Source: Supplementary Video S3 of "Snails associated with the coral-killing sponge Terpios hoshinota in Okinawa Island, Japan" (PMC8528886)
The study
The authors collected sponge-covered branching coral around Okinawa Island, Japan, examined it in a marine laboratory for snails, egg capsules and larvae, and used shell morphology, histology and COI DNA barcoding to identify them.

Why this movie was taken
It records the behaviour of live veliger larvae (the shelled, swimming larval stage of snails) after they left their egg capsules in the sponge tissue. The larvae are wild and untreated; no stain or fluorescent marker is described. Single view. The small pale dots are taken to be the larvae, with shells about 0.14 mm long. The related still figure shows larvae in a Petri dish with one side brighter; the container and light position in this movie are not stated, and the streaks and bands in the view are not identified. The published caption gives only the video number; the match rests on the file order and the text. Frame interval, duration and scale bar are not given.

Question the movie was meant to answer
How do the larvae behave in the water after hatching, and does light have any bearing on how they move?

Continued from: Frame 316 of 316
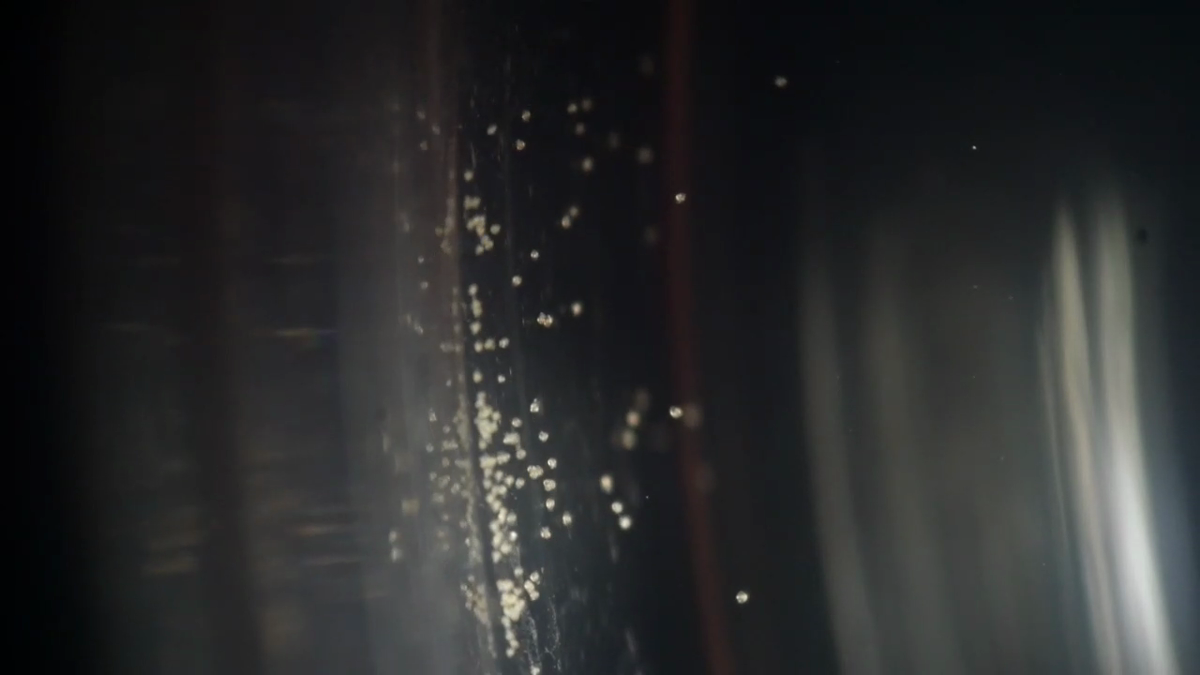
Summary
Newly hatched veligers swim with a ciliated velum, which in gastropods generally lifts and steers the shelled body; it is not resolved here. Throughout the movie (frames 1 to 316, the last a repeat; no real time given), some 45 to 60 distinguishable larvae stay crowded along one boundary, probably the container wall or water edge, while a couple of dozen swim in the water beside it. Fainter dots across the boundary move as mirror images, so it is a reflecting surface. The crowd is actively maintained: larvae leave its edge (frame 58), return (frame 77) or loop out and back (frames 110, 151), with no clear loss of members. Its internal groups keep reforming, from a ring around one larva (frame 110) to a column (frame 151) and a short row (frame 266). The fastest larvae farther out were split between inward and outward around frame 199, then swam mostly outward around 235 and along the boundary around 251. Their paths briefly resembled a circulation at 266, but opposing courses by 283 weakened that idea, and one larva's path closed into a single wide loop (frames 169 to 315). Independent velar swimming plus retention at a surface explains most of this; a weak directional cue and local flow remain possible.

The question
The movie answers this partly. It shows how the larvae behave: they swim actively and individually, with runs, stalls, turns and loops (frames 29, 77, 110, 315), and they gather persistently at one boundary while exchanging members (frames 1, 185, 315). It does not show whether light affects their movement. Crowding and inward runs (frames 77, 199) fit attraction to light, but stalls and reversals (frames 217, 315) show that any attraction is weak or uneven, at least one long inward run was the return arm of a loop (frames 266 to 315), and a wall, gravity or flow could also hold a crowd. The light's position is unknown and the scene's brightness stays constant to within a few percent, so phototaxis is neither shown nor excluded. Hatchlings of some other snails, such as cowries, do swim toward light (PMC10090884).

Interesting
First, larvae repeatedly leave the crowd and return (frames 77, 110, 151). The crowd could therefore be a balance between brief residence at a surface and free swimming. I am confident of the exchange but not its cause. Tracking individuals in three dimensions, with the light moved between walls and a dark control under infrared, would separate surface retention from phototaxis.

Second, looping occurs at very different scales: one isolated larva circled within little more than a shell width (frame 77), others made wider loops (frames 110, 151), and one took about 146 frames to close a loop some thirteen shell widths by ten (frames 169 to 315). Tracked larvae turned in either sense. These may be helical paths seen from different angles, which could help a larva sample its surroundings. I am confident of the looping and unsure of its function. In slipper-snail larvae, speed follows velum spread and position rather than ciliary beat frequency (PMC3867405), so high-speed imaging of the whole velum with two-camera tracking would be the test.

Third, larvae farther out changed their prevailing heading (frames 235 to 266), possibly through currents stirred by the crowd. My confidence is low, because few larvae were involved and near neighbours shared headings only weakly. Tiny specks slid together along the boundary by about a shell width (frames 185 to 199) without the larvae following, so they may mark a surface film rather than the water the larvae swim in. Passive tracer beads, with and without larvae, would test for flow.

